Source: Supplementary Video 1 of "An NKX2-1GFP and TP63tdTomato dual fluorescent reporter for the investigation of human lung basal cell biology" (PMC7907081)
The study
The authors insert tdTomato into the TP63 gene of a human induced pluripotent stem cell line (BU3) that already carries GFP in NKX2-1, a lung lineage gene. TP63 marks basal cells, the stem cells of the airway. Cells positive for both reporters are sorted from lung organoids and tested for what they can become.

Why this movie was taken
It is part of the test of differentiation potential. Double-positive cells were seeded on Matrigel-coated Transwell inserts, grown to confluence, then cultured with medium only below and air above (air–liquid interface) for about 2 weeks, with no added cytokine, 10 ng/ml IL-6 or 10 ng/ml IL-13. Which of these conditions is filmed is not stated. It is a single panel that appears to be transmitted light in colour, with no evident fluorescent reporter signal. The microscope, frame interval, real duration and scale are not given; no clock or scale bar is visible in the supplied frames.

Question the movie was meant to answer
Is there any movement in the living culture, and if so, where and of what kind?

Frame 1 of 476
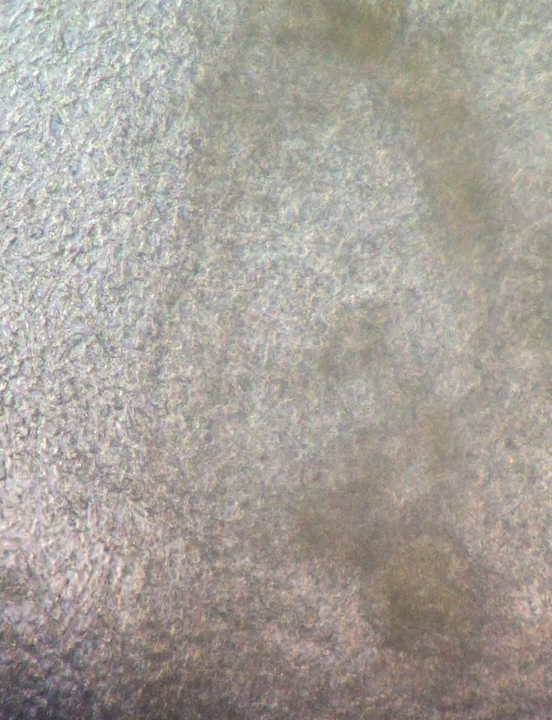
Human airway basal cells, the TP63-positive stem cells of the airway lining, have been grown here from iPSCs as a sheet on a porous membrane, fed from below and exposed to air above. In airway epithelium, basal cells stay anchored to the matrix and renew themselves, while some daughters become mucus-producing secretory cells and others multiciliated cells. The latter dock hundreds of basal bodies under the apical membrane and grow motile cilia, whose dynein motors slide microtubule doublets to beat, typically several to over ten times a second, and push mucus along. Movement in the living sheet would therefore test whether sorted cells can make working ciliated cells, though drifting mucus or debris must be told apart from local, rhythmic beating.

At this moment the cells form a continuous, densely packed layer with no open gaps, as expected after confluence; refraction at their edges gives the fine grain, clearest along one side. Elsewhere the layer blurs into broad, denser patches, probably where the epithelium is thicker or folded, or where mucus and shed cells have collected, some of it outside the focal plane. Individual cilia cannot be resolved, cell types cannot be assigned without marker signal, and one still frame cannot reveal beating.

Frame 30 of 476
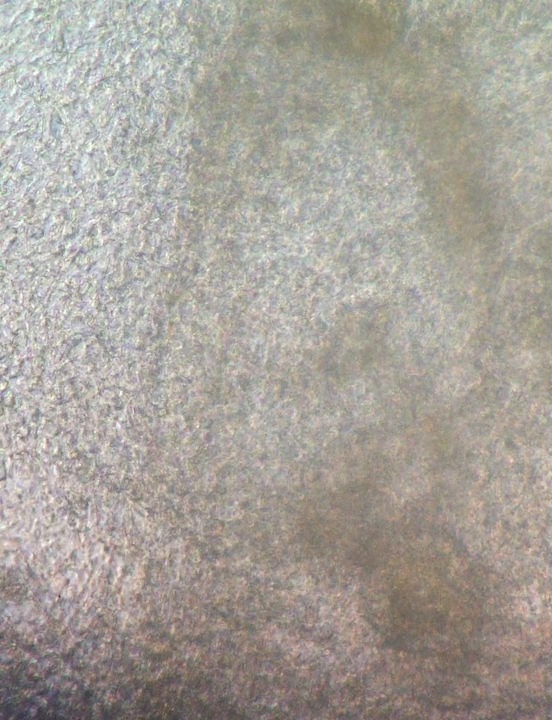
Two kinds of movement appear over a sheet that itself stays put. The small central dense patch pulses rhythmically, its grain lightening and darkening in step about every four to five frames, roughly six times in this interval, while the lower dense patch and the clear sheet do not. Meanwhile a faint, out-of-focus rounded body, probably a shed cell or mucus globule, drifts from the clear side of the sheet toward that patch. Cells keep their neighbours, and none crawls, divides or is shed.

Rhythm confined to one patch is what a group of multiciliated cells, or material rocked by them, could produce. If this was filmed at 30 frames per second, it is about 6 to 7.5 beats per second, close to the median of 8 reported for healthy iPSC-derived airway cultures [PMC10252476]. Loose material rocked by vibration of the fluid would also pulse, however, and no cilia are resolved. Whether the sorted cells have made working ciliated cells remains open.

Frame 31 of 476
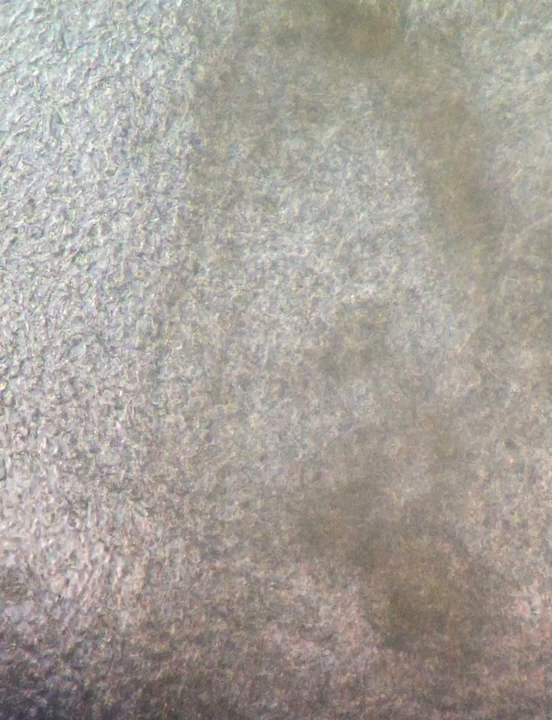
The sheet did not visibly change between these two consecutive frames. The packed cells keep their outlines and neighbours, a small dark speck among them stays in place, and the dense patches neither drift nor change shape. The fine texture is redrawn across the whole field at once, which points to image encoding rather than to cells. The central patch, which pulsed through the preceding frames, does not stand out clearly from this redrawing.

A pulse that takes four to five frames advances only about a quarter of a cycle in one step, and the redrawing can hide that much. This pair therefore neither weakens nor strengthens the earlier rhythm. Following the same spot over successive frames is the fair test, because a multiciliated cell, or material moved by one, would change repeatedly while its neighbours stayed still.

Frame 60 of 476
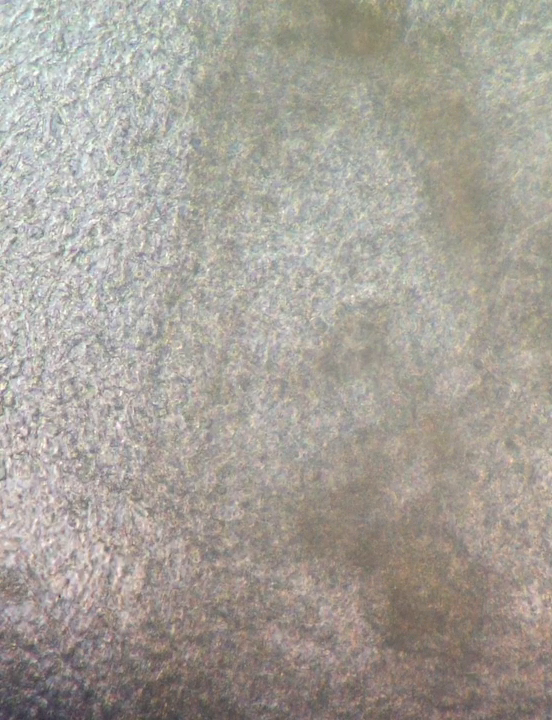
The central dense patch keeps pulsing strongly, about every four to five frames, with its parts brightening and dimming together rather than in a travelling wave. The rounded body continues its drift toward it, and a second, larger out-of-focus body begins to enter from the clear edge of the field. Material is therefore moving in fluid outside the plane of the cells, though it is not clear whether this is apical fluid or the medium under the membrane.

The epithelium itself holds its arrangement: cells keep their places, and a compact dark body beside the lower dense patch stays put. In other mature airway cultures confluent cells become jammed and hardly exchange places, though a short recording would also make slow crawling look like stillness. The small, bright curved structure at the notch of the lower patch stays in place, so it is probably a cell edge or stuck strand. The drift could be ciliary transport or passive flow.

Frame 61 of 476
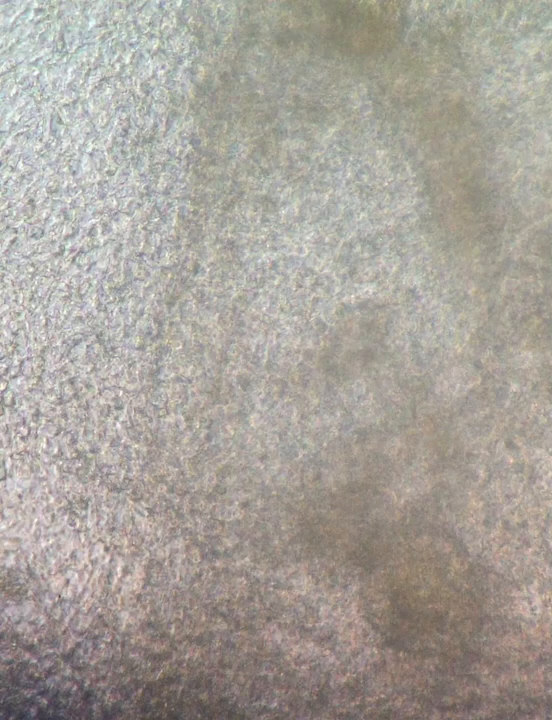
The central dense patch changes about twice as much as the rest of the field between these two consecutive frames, so its pulse stands out even though fine contrast is redrawn over the whole sheet at this step. Elsewhere the small rounded outlines, probably individual cells or their apical domes, keep their positions. The curved structure at the notch of the lower patch holds the same place and bend, as a fixed cell edge or stuck strand would.

How many beating cells to expect depends on the unstated condition. In other airway cultures IL-6 favours ciliated cells, whereas IL-13 increases mucus-producing goblet cells and reduces ciliated ones [PMC3650011]. A single pulsing patch cannot tell these apart, because its motion could be ciliary or passive, and whether the sorted basal cells have produced working ciliated cells remains open.

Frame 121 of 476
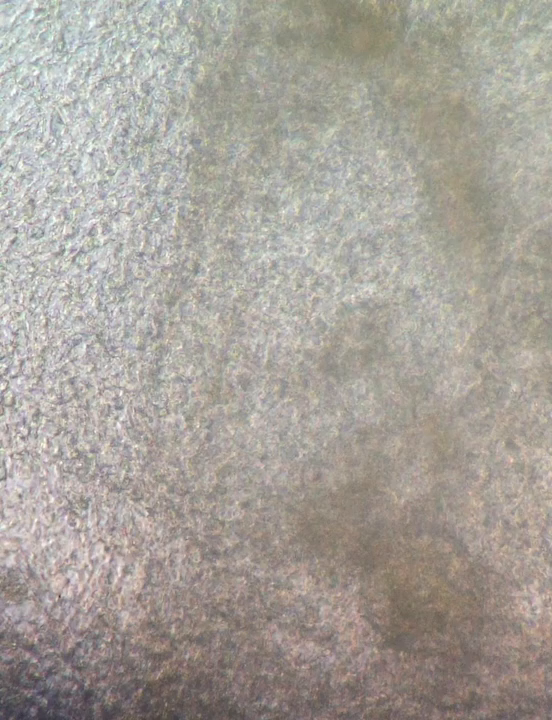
Rounded, out-of-focus bodies are carried past the stationary cells. The leading one moves steadily toward the central dense patch, and the second, larger one comes fully into the field behind it on nearly the same track. They travel at the same speed, about a third of the larger body's blurred width every 30 frames. Fluid is therefore flowing in one direction here, while the sheet's cells and a tiny dark speck on or among them stay put, the speck perhaps stuck or inside a cell.

Cilia could drive such flow: mucus at the rim of well-ciliated bronchial cultures moves at about 200 micrometres per second [PMC5799192]. Without a scale or frame rate the speeds cannot be compared, and passive fluid flow would also carry bodies in parallel. The patch still pulses but less strongly by the end, and the bodies' slow drift shows no matching slowdown.

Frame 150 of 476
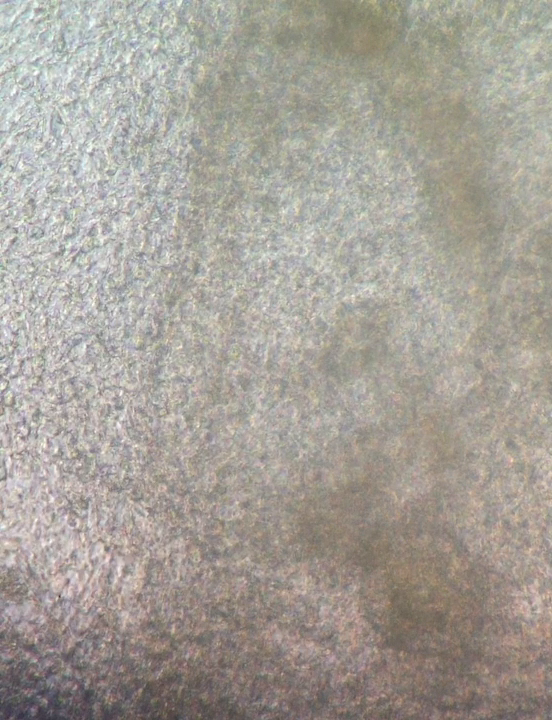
The central patch's pulsing dies down over this interval to less than half its earlier strength, without stopping, while the two rounded bodies keep drifting toward it at their former pace. The cells beneath keep their neighbours, the dense patches hold their borders, and the bright curved structure at the notch of the lower patch keeps its place and bend. A rhythm that wanes while the flow continues suggests that the drift does not depend on this patch alone.

Culture age may matter. In bronchial cells at air–liquid interface, motile cilia were first detected by staining about 14 days after air exposure, and ciliated cells became more numerous by day 28 [PMC4313097]. If this layer is near that age, beating cells could be few and clustered, as one active patch would fit. That is a guess; motion from outside the cells could wax and wane too.

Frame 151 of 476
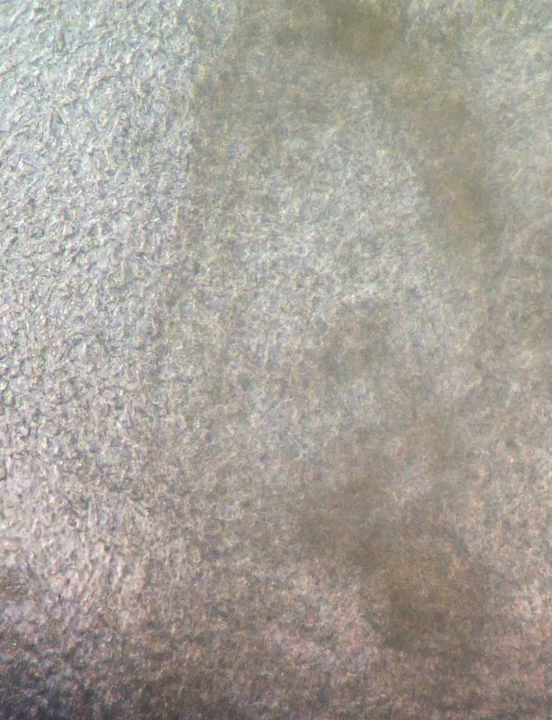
The epithelium did not visibly change between these two consecutive frames. The small rounded cells and the more elongated outlines near the sheet's lower edge keep their places, and the tiny dark speck among them has not moved. Fine contrast is redrawn across many cells together, clear and dense regions alike, which fits re-encoding of the image better than ciliary activity. No single cell flickers while its neighbours stay still.

The elongated outlines could be stretched or flattened cells, or folds seen at an angle. Shape alone cannot identify them as basal, secretory or ciliated, because a ciliated cell is defined by its apical cilia, which are not resolved here. The stillness therefore says that the layer is holding together over this step, not which cell types the sorted basal cells have made. Ciliary beating remains neither shown nor excluded.

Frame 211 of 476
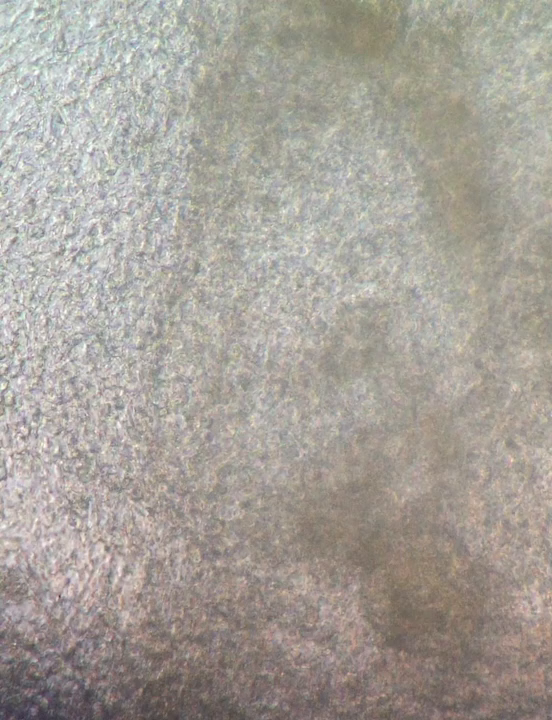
The central dense patch pulses strongly again early in this interval, at the same four-to-five-frame rhythm, then weakens. The rounded bodies keep drifting toward it, and the larger one now clearly rocks back and forth along its line of travel, in step with the patch but at a fixed lag. The cells and the compact dark body beside the lower patch stay put.

This sharing matters. Multiciliated cells commonly beat at their own phases until fluid and polarity align them, whereas here a whole patch and a body well away from it keep one rhythm. Either the patch's cilia push fluid far across the culture, or the fluid is rocked as a whole, for example by vibration, and moves everything loosely held. The dense patches gain no new edges, so no large mucin burst is evident, but slow secretion would not show. Working ciliated cells remain neither shown nor excluded.

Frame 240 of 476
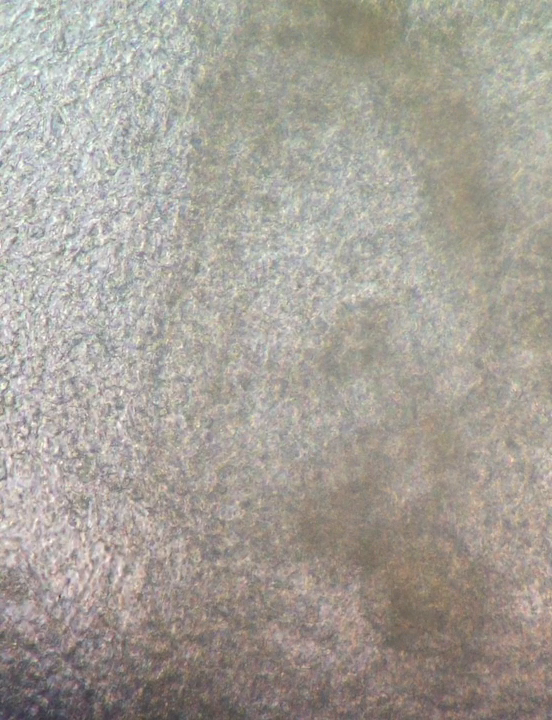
The central patch again pulses strongly through most of this interval, and the larger rounded body rocks with it as both bodies drift on. A small refractile spot in the clear part of the sheet also flickers in this burst, as it did in earlier ones. The cells keep their neighbours, and both the compact dark body and a tiny bright point beside it stay in place.

The sheet itself shifts minutely along the same line at this rhythm, far less than the floating body, which moves by a few hundredths of its blurred width. A faint motion shared across the sheet is not what one patch of cilia would readily produce, so vibration that rocks the culture and stirs its loosely held material is a serious explanation. The still bright point may be stuck in mucus or lie inside a cell. Ciliary force within the patch is not excluded.

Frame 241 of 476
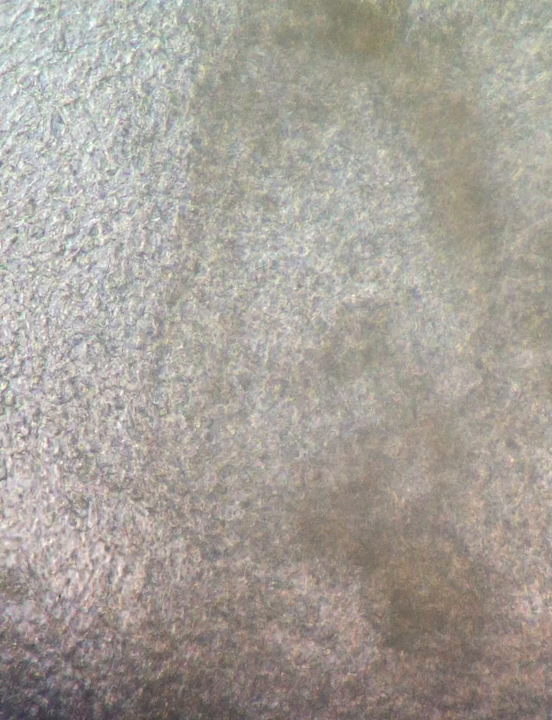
The epithelium did not visibly change between these two consecutive frames. The rounded cells and the elongated outlines near the sheet's lower edge keep their places and neighbours, and the small dark speck among them stays put. Fine contrast becomes slightly crisper across many cells at once, and the central patch changes no more than its surroundings, so its pulse does not show in this step.

At 30 frames per second, cilia beating ten times a second would pass through a third of a full beat cycle between frames, and the patch's own slower rhythm through about a quarter. That would alter the light over clearly resolved cilia, but the redrawing of the image at this step can mask a change that small. The pair therefore says little about beating, and working ciliated cells remain neither shown nor excluded.

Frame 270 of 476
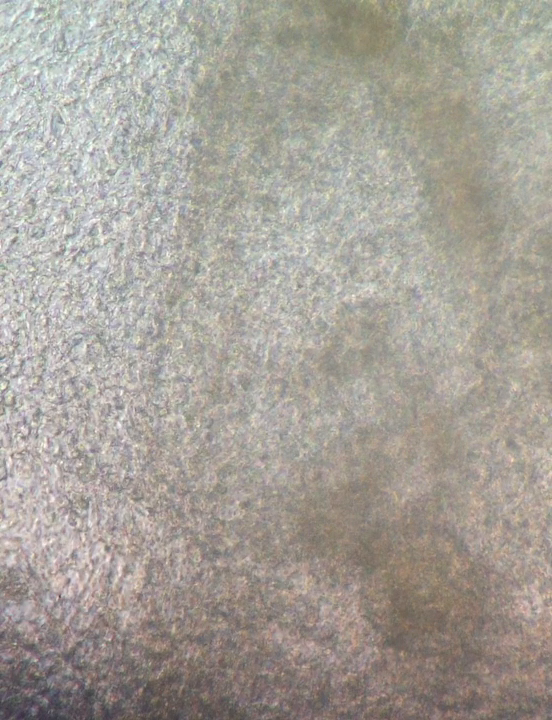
The central patch's pulsing weakens sharply over this interval, although the rounded bodies keep drifting toward it at an unchanged pace. A third out-of-focus body starts to enter from the clear edge on a parallel track, so the flow carrying them is broad rather than a single stream. The packed cells keep their neighbours, and the compact dark body, the bright point near it and the curved structure at the lower patch's notch all hold their places.

Still cells beneath moving fluid can have several causes. In other airway cultures, cilia beat within a thin watery layer that the epithelium maintains by balancing chloride secretion against sodium absorption, and thick mucus pressing on the cilia slows transport. The immobile dense patches could include such mucus, but neither their composition nor the liquid depth can be read here. The bodies could instead be drifting in the medium under the membrane, where no cilia would drive them.

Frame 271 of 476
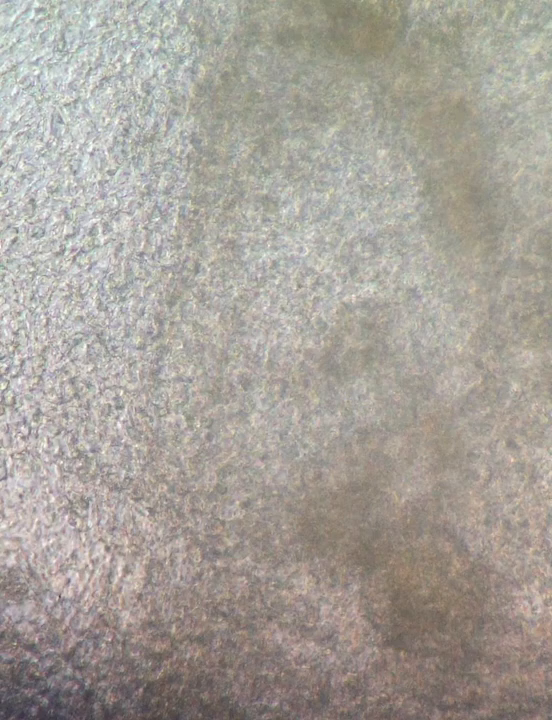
The epithelium did not visibly change between these two consecutive frames. The rounded cells, the elongated outlines near the sheet's lower edge and the small dark speck beside them keep their places and neighbours. A thin, bright, straight edge among the cells also keeps its position and angle, so it is probably a cell border or small fold. Fine contrast becomes slightly crisper across many cells together, as re-encoding would do, and no single cell changes on its own.

The central patch also changes no more than its surroundings. Its pulsing had already weakened over the preceding frames, so any quarter-cycle step would be faint and easily lost in this redrawing. The lack of a local change therefore neither shows nor excludes working ciliated cells; if cilia drive the patch, they are moving it only weakly now.

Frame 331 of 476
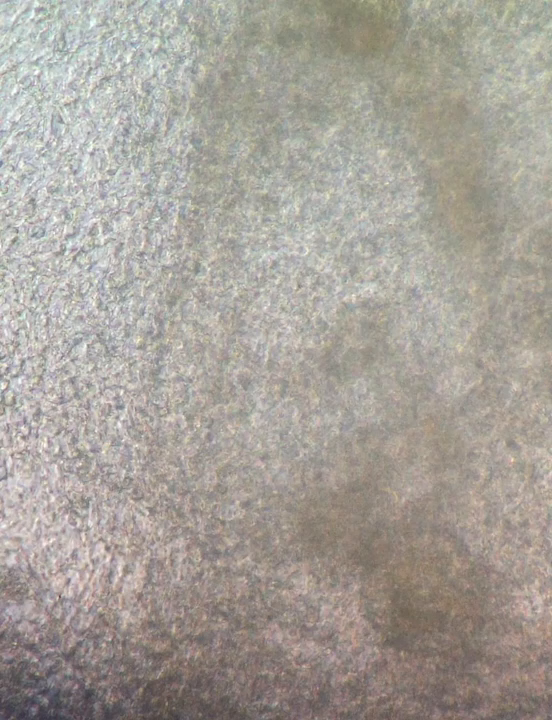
The central patch's pulsing falls almost to the level of the still sheet, its quietest stretch so far, yet the three rounded bodies go on drifting toward it in parallel at the same speed. The steady flow therefore does not need the patch's rhythm. If cilia drive the drift, they probably lie elsewhere; otherwise the fluid is flowing passively.

The sheet itself holds: the rounded cells and the elongated outlines below them keep their places and neighbours, the small dark speck stays put, and the dense patches hold their borders. In other epithelia, cell crawling, division and extrusion take minutes to hours, so if this was filmed near video rate an unchanged cell pattern is expected whatever the cells have become. A pause with later recovery would be possible for beating cilia, but a fading external vibration would look similar. Working ciliated cells remain neither shown nor excluded.

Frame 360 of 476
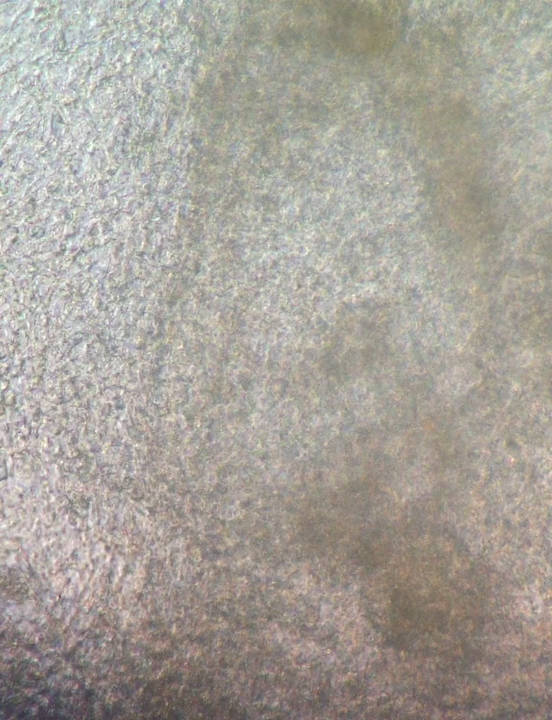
The central dense patch begins to pulse again, weakly, at a similar rhythm, after being almost quiet. The rounded bodies keep drifting toward it at the same pace, and the leading one now nears the patch's fringe. The packed cells keep their neighbours, the compact dark body and the bright point beside it stay in place, and the curved structure at the lower patch's notch neither bends nor shifts.

The return in the same place shows that this patch is a lasting site of motion rather than a brief disturbance. It may hold multiciliated cells whose beating varies, or it may be a loosely attached clump of mucus and cells that moves whenever the fluid is rocked. The shared phase across the patch favours something moved as a unit, but cilia beneath it are not excluded.

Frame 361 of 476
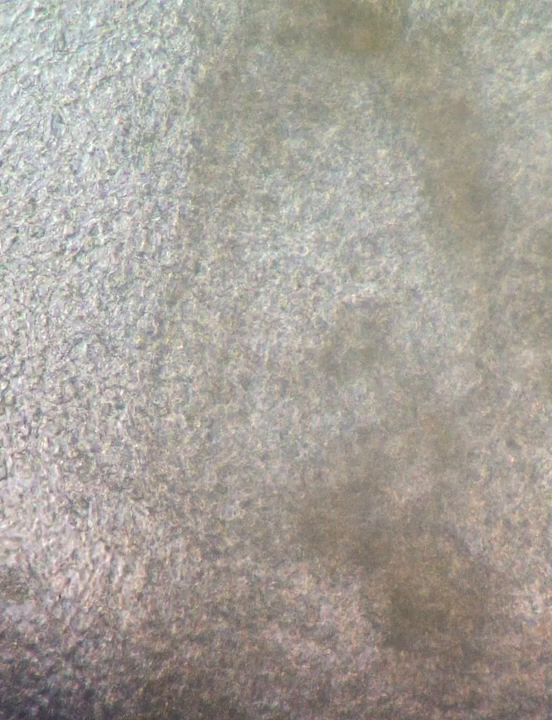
The sheet did not visibly change between these two consecutive frames. Around the lower dense patch the cells keep their arrangement, and the compact dark body, the bright point beside it and the curved structure at the notch all hold their places. Fine grain softens across the lower patch and its surroundings together, as re-encoding would do. The central patch changes slightly more than most of the field, as its returning pulse would predict, but one step alone would not show a rhythm.

The lower patch is a weak place to look for cilia. Motile cilia project from the apical surface, and where the layer is thickened or folded, or covered by secretion, that surface may lie outside the focal plane. Beating there could be blurred away, so its stillness says little about ciliation. That the equally blurred central patch does move shows that blur alone need not hide motion.

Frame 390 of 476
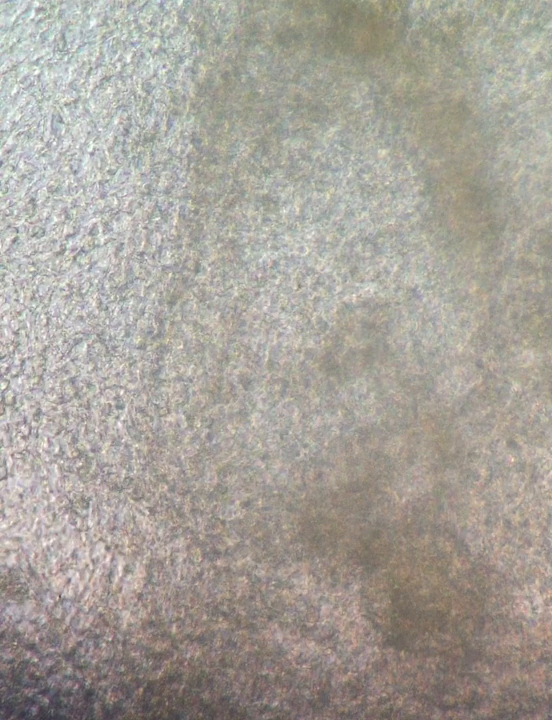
The central patch pulses more firmly again, and the leading rounded body, still drifting at its former pace, reaches the fringe of the moving region. The other two bodies follow on parallel tracks. Around the lower dense patch the cells keep their arrangement, the compact dark body and the bright point beside it hold their places, and the curved structure at the notch neither bends nor shifts.

The leading body is neither thrown aside nor stopped as it arrives, so a strong local ciliary current at its depth is not evident. It may lie well above or below the apical surface, out of reach of the cilia. A rhythm also cannot separate ciliary beating from loose material rocked by vibration; staining this patch for a ciliary marker would be needed. Working ciliated cells remain neither shown nor excluded.

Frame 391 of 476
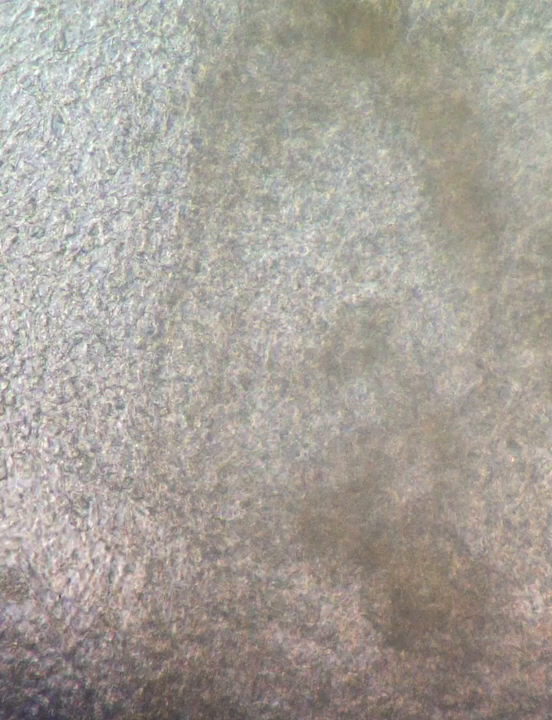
The central dense patch changes more than nearly all of the field between these two consecutive frames, in keeping with the pulsing of the preceding interval. The other cells did not visibly change: the rounded cells and the elongated outlines near the sheet's lower edge keep their places and neighbours, the thin straight edge among them holds its angle, and the small dark speck stays where it has been. Fine grain is smoothed over many of the dimmer cells together, as re-encoding would do.

That smoothing matters for the biology, because a ciliary tuft seen from above would probably give only a faint shimmer over one cell, the kind of low-contrast detail lost here. The better-resolved cells are the fairer test for isolated ciliated cells, and none flickers on its own. The speck shows no jostling either, unless it is stuck or beneath the cells. Working ciliated cells remain neither shown nor excluded.

